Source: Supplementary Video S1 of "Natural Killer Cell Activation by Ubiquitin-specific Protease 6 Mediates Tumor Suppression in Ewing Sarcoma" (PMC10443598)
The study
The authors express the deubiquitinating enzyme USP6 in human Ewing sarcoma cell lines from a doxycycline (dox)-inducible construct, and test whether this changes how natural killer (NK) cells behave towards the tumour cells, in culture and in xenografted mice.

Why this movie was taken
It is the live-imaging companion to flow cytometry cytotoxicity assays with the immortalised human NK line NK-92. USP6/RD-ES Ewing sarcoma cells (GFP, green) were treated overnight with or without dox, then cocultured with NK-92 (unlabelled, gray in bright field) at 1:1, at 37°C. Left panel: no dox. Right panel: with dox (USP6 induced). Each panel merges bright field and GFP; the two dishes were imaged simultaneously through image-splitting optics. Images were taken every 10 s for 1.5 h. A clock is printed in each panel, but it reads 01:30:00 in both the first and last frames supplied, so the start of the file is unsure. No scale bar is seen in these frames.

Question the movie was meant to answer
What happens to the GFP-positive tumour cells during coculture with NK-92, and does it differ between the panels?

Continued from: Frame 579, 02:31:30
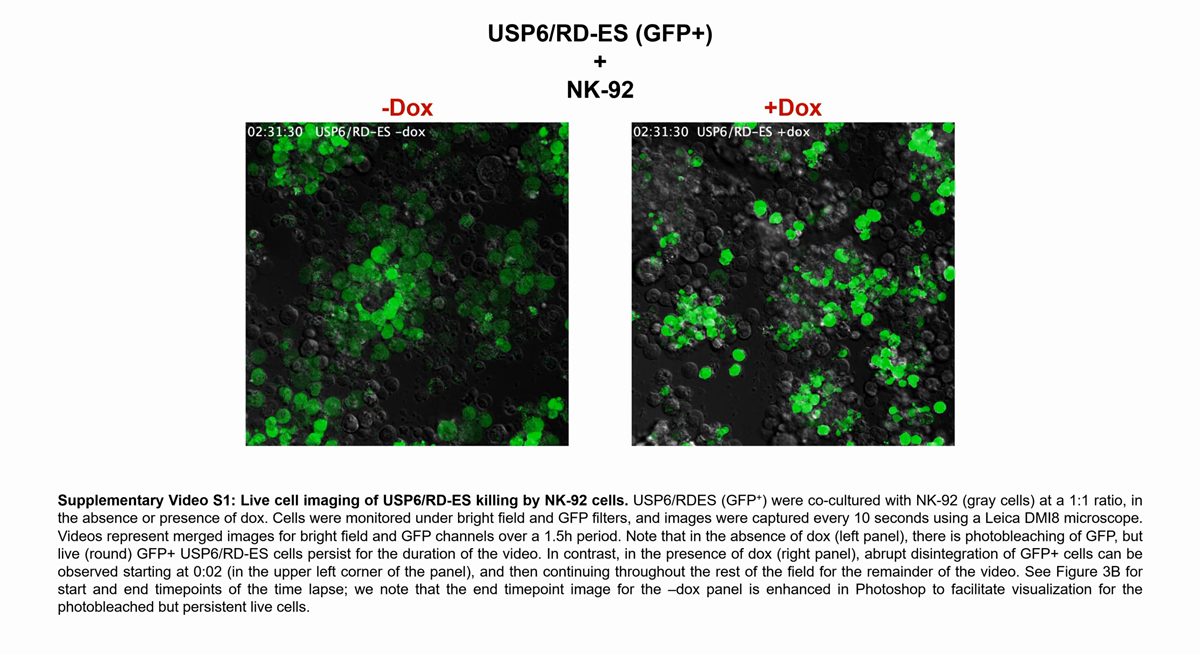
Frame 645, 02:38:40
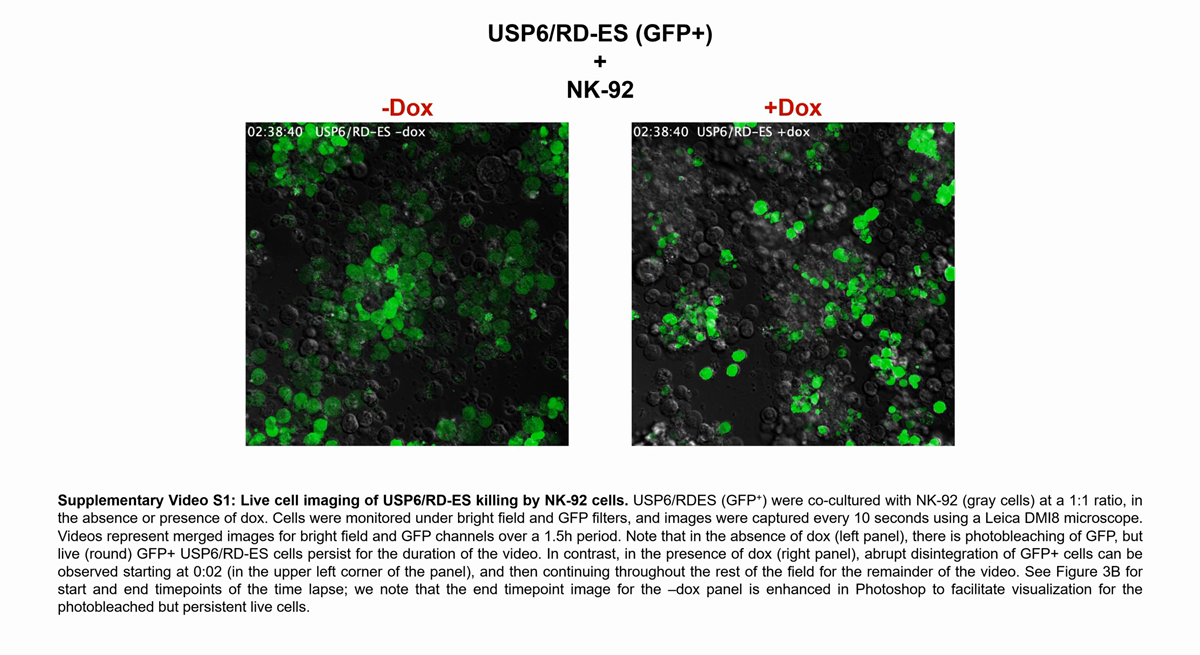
The USP6-expressing tumour cells keep dying, including one that had seemed resistant. The bright neighbour of the faded remnant, left of centre, becomes irregular over several minutes and ends as a smaller, lobed body with a separate GFP-positive piece beside it. This looks like apoptotic blebbing and fragmentation, since the pieces keep their GFP. The remnant itself is now almost undetectable, so two adjacent cells are lost by different visible routes, leakage and break-up, at different times. Its earlier persistence was delay, as in the bottom cluster. Near the bottom edge the reverse shape change occurs: a lobed GFP-positive cell rounds up into a smooth, evenly dimmer body, as a swelling, leaky cell would.

The left-hand cluster also loses GFP from its outer and lower cells, leaving granular remains, while its right side stays bright. The bottom and right-of-centre clusters thin further, and a round single near the right edge breaks into speckles. The three round cells below the left-hand cluster still keep their GFP and shape, so death remains selective, perhaps by chance of NK-92 engagement.

The -dox tumour cells stay mostly round and in place, with no comparable break-up.

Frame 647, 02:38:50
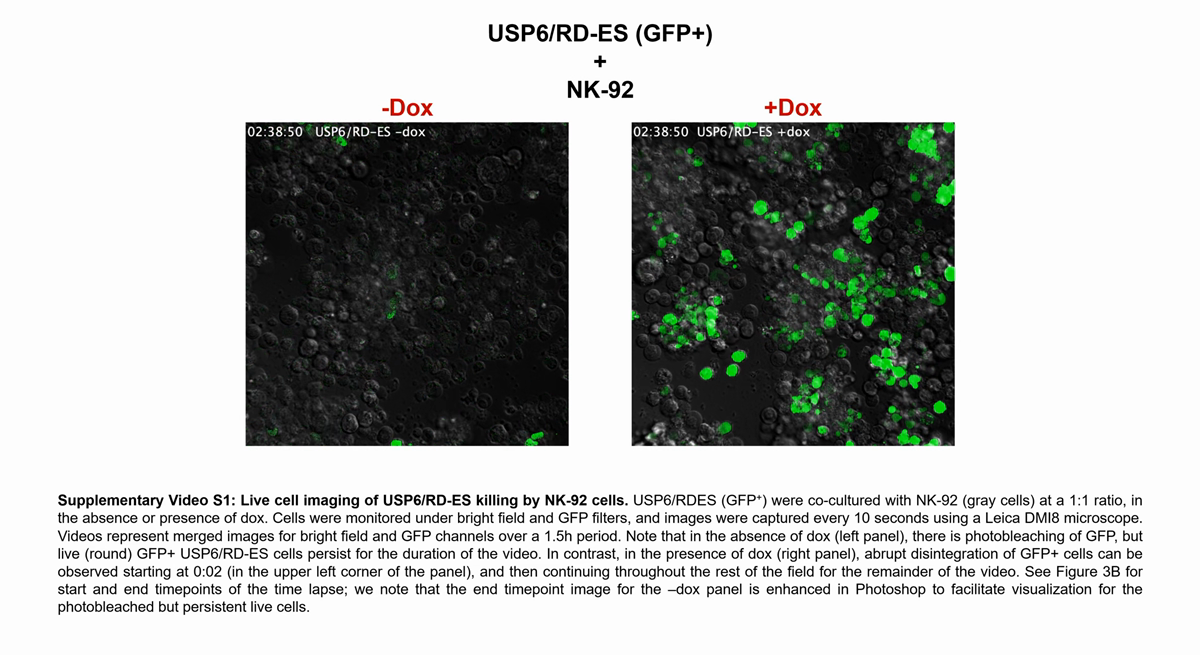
The -dox tumour cells did not die in these 10 s. Killing is staggered from cell to cell, and perforin leakage would not darken nearly every cluster at once while unlabelled cells keep their outlines and places. Only the brightest cells, such as the central crescent and a few at the top and bottom edges, stay above the cutoff. This is a change in exposure or display, so this frame cannot show how many cells survive.

Without GFP overlay, the central -dox cluster looks pale and granular, with few clear cell outlines, although its cells appeared mostly round and GFP-filled just before. Granular texture therefore does not by itself mark remains, as I assumed for +dox; staggered loss and GFP-positive fragments are the stronger evidence of death there.

The USP6-expressing cells show no clear change.

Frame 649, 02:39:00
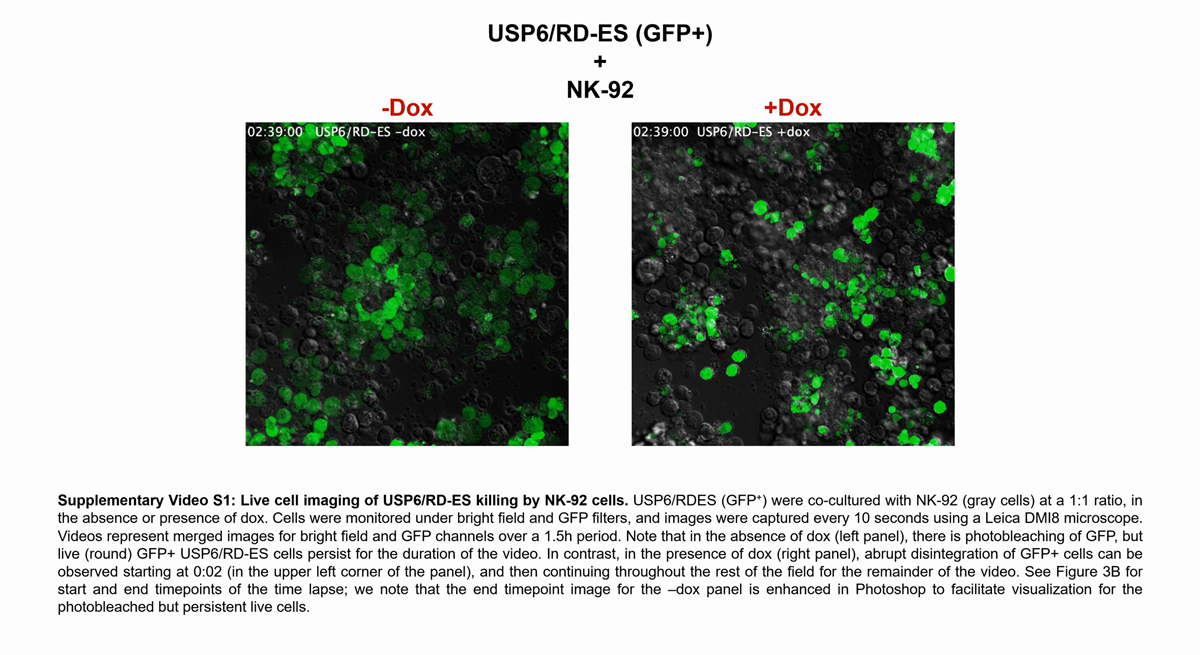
The -dox tumour cells were still there and still held their GFP. Nearly every cluster regains signal at once, in the same positions and at the same level as before, and no cell can refill with newly made, matured GFP in 10 s. The preceding darkness was therefore a brief imaging or display fault.

Most cells in the central, right-hand and corner clusters are round and fairly evenly filled, as expected if membranes still hold soluble GFP, though early apoptosis could look the same. Intensity differs widely between whole cells, which unequal expression or bleaching would explain. Some cells are mottled or speckled rather than evenly filled, mainly along the lower-left flank of the central cluster and in the right-hand cluster, and a small irregular GFP-positive piece lies nearby. These are probably damaged or dying, consistent with low but real death without USP6.

The USP6-expressing cells show no clear change, remaining as separated survivors and fragments among granular material.

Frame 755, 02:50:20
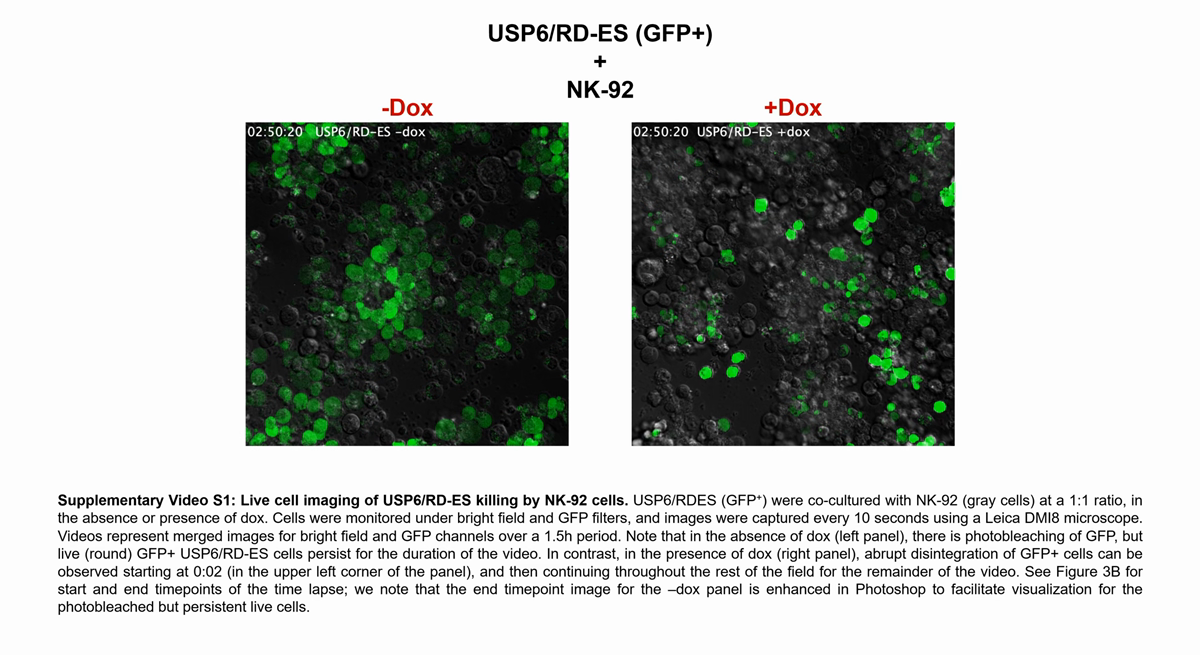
The USP6-expressing tumour cells go through another wave of death, again cluster by cluster. The remaining core of the upper-right corner cluster, already about half its original area but still GFP-filled, holds for about four minutes, then breaks over the next seven or so into dim speckles. The bottom cluster loses nearly all its GFP, leaving granular material, and the left-hand cluster's bright right side thins to a few bodies. Because the -dox cells barely dim meanwhile, bleaching is an unlikely cause. Fragments that earlier held GFP now fade too, so apoptotic bodies are probably becoming leaky, as in secondary necrosis.

The single cell near the bottom edge, already rounded, instead dims as a smooth sphere, perhaps through a leaky but unbroken membrane.

The three round cells below the left-hand cluster survive, but so do several bright cells at lower right, amid unlabelled cells. Scarce NK-92 encounters alone therefore explain survival less well; failed or late synapses, or uneven USP6 induction, are possible.

The -dox clusters stay in place, mostly round and GFP-positive.

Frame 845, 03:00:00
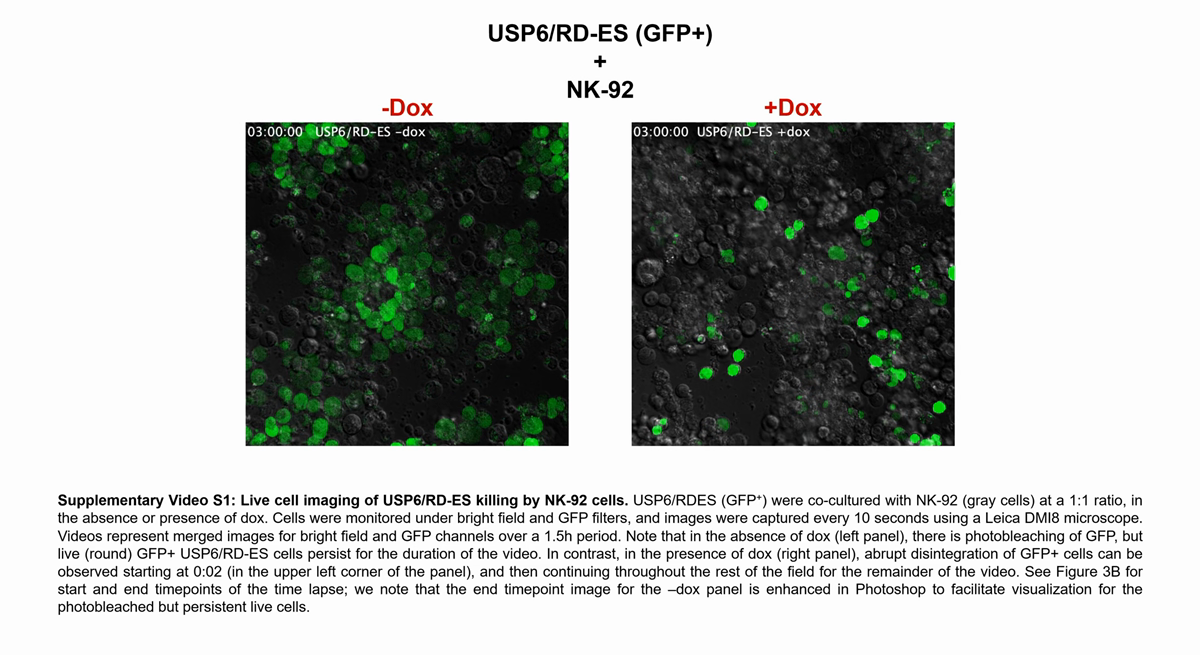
The USP6-expressing tumour cells have moved from new cluster collapse into loss of what remained. Few intact clusters are left to break. GFP-positive fragments fade over these ten minutes in the left-hand, bottom, upper-right and right-of-centre clusters, leaving granular material. This fits apoptotic bodies becoming leaky, as in secondary necrosis. The slower pace need not mean NK-92 cells are exhausted; they may simply have fewer targets.

Intact-looking cells are still being lost: the lower-right cluster gives up about 40% of its remaining GFP-positive area as bright cells turn mottled, and one cell just below the bright upper-right pair dims while the pair stays bright. The smooth round cell near the bottom edge fades further without breaking up, as slow leakage would produce.

The three round cells below the left-hand cluster and several singles in the lower-right corner keep their GFP 90 minutes after the baseline, so killing is extensive but incomplete here.

The -dox clusters remain mostly round and GFP-positive under the same coculture, which supports a USP6-dependent vulnerability. Without tumour-only +dox cells, the part played by NK-92 remains inferred.

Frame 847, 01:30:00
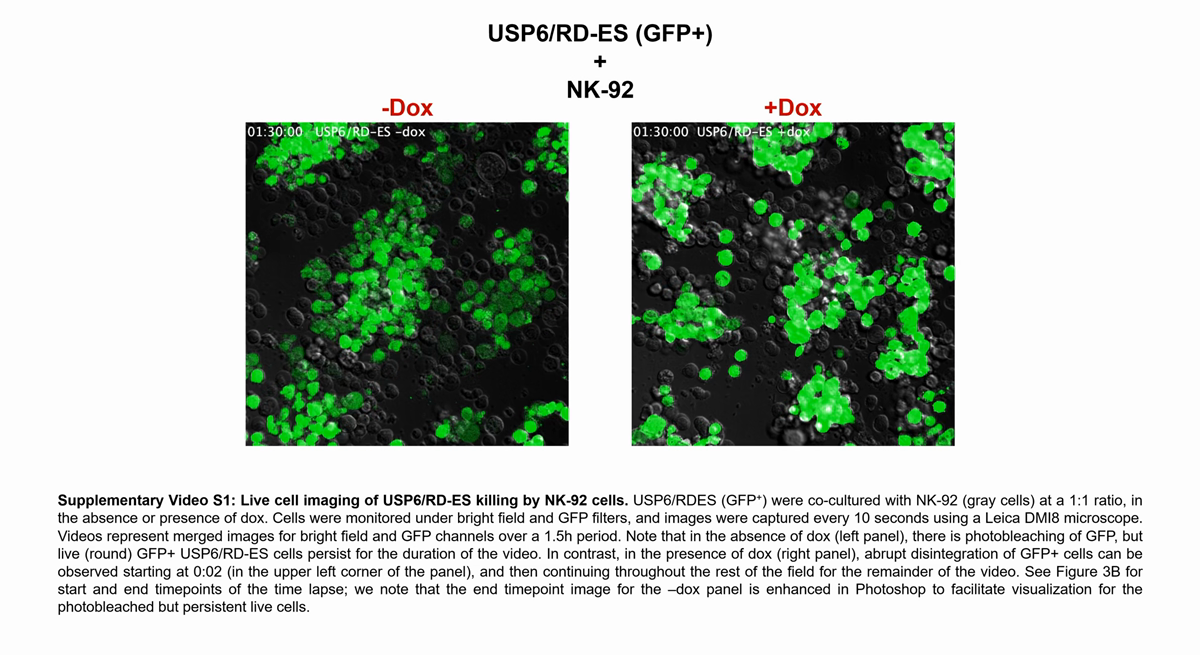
The tumour cells have not recovered: the clock is back at 01:30:00, so the movie has returned to its start, and dead cells could not rebuild whole clusters with GFP in one step. The two frames therefore compare 90 minutes directly.

Nearly every USP6-expressing cluster that began packed and GFP-filled ended as granular material with faint bodies, and the area holding any detectable GFP fell to about a quarter. Survivors were mostly singles or pairs: the three round cells below the left-hand cluster, and several between the upper clusters, barely moved and kept their GFP. Roughly half of the isolated cells were lost too, so the bias is one of degree; cluster cells may have been likelier to be hit, perhaps because NK-92 gather there, or death may have spread between neighbours.

Granular material ended up beyond the original clusters, covering part of the dish that was empty, so my view that remains stayed in place was too simple; debris probably spread or cells swelled, and some unlabelled cells may have died too.

The -dox clusters kept about 95% of their GFP-positive footprint and mostly rounded cells. Their displayed GFP fell by about half, to nearly the same fraction in four separate clusters, as bleaching would give and staggered killing would not.

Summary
NK-92 cells kill by forming a synapse with a target and, in other work, mainly through perforin and granzymes (PMC10361870), which permeabilise it and trigger apoptosis. Here, GFP retained in smooth, rounded tumour cells suggests intact membranes, while fading or fragmentation suggests damage.

At 01:30:00 both dishes hold packed GFP-filled clusters touched by unlabelled, presumably NK-92, cells. With USP6 induced, the top cluster opens from about 01:35 and the upper-left cluster is mottled by 01:41 and dying in numbers by 01:59, when a large lower-left cell also empties within two minutes. Loss opens the cluster right of centre by 02:10 and the bottom cluster by 02:21, and the last core of the upper-right corner breaks by 02:50. Some cells fade in place and others break into GFP-positive bodies, which later fade too, probably as secondary necrosis. By 03:00 mostly granular material, fragments and scattered survivors remain.

Without dox, displayed GFP falls by about half, evenly between most clusters, which fits bleaching; tumour cells stay mostly round and in place. Abrupt whole-dish brightness changes at 01:47:40 and 02:38:50 are imaging or display effects. The final 01:30:00 frame is the movie restarting.

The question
USP6-expressing tumour cells progressively lose GFP and disintegrate during coculture, whereas most -dox cells persist with bleached GFP. The area with any detectable GFP falls to about a quarter with dox but stays near 95% without. Compare 01:30:00 with 01:59:10, 02:31:10, 02:50:20 and 03:00:00. Staggered loss beside bright neighbours argues against bleaching in +dox.

It only partly explains the cause. No synapse or lethal hit is resolved, and tumour cells with dox but without NK-92 are not shown, so dox or USP6 toxicity is not excluded. It is one field per condition, and different display levels prevent comparing brightness between dishes. Mottled cells on one flank of the central -dox cluster, and a GFP-poor pocket within it, suggest some loss without USP6.

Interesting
First, clusters collapse at different times, and survivors at the end are mostly singles or pairs, although about half of the isolated cells are lost too. NK-92 may gather at clusters, or dying cells may endanger neighbours through cytokines or released contents. I am fairly sure of the pattern, unsure of the cause. Label and track NK-92, compare dispersed with clustered targets, and block TRAIL, FasL or TNF.

Second, GFP disappears in two ways: emptying in place, sometimes leaving a pale granular ghost, or break-up into bright bodies. This could reflect early membrane permeabilisation versus apoptosis. I am moderately sure there are two routes. Image a caspase-3 reporter with a membrane-impermeant dye, with caspase or perforin inhibition.

Third, a few USP6-expressing cells, such as three below the left-hand cluster, keep their GFP and shape for 90 minutes. Low USP6, missed encounters or failed synapses could explain this; survival is clear, but resistance is speculative. Tag USP6, count contacts per cell, and rechallenge sorted survivors with fresh NK-92.

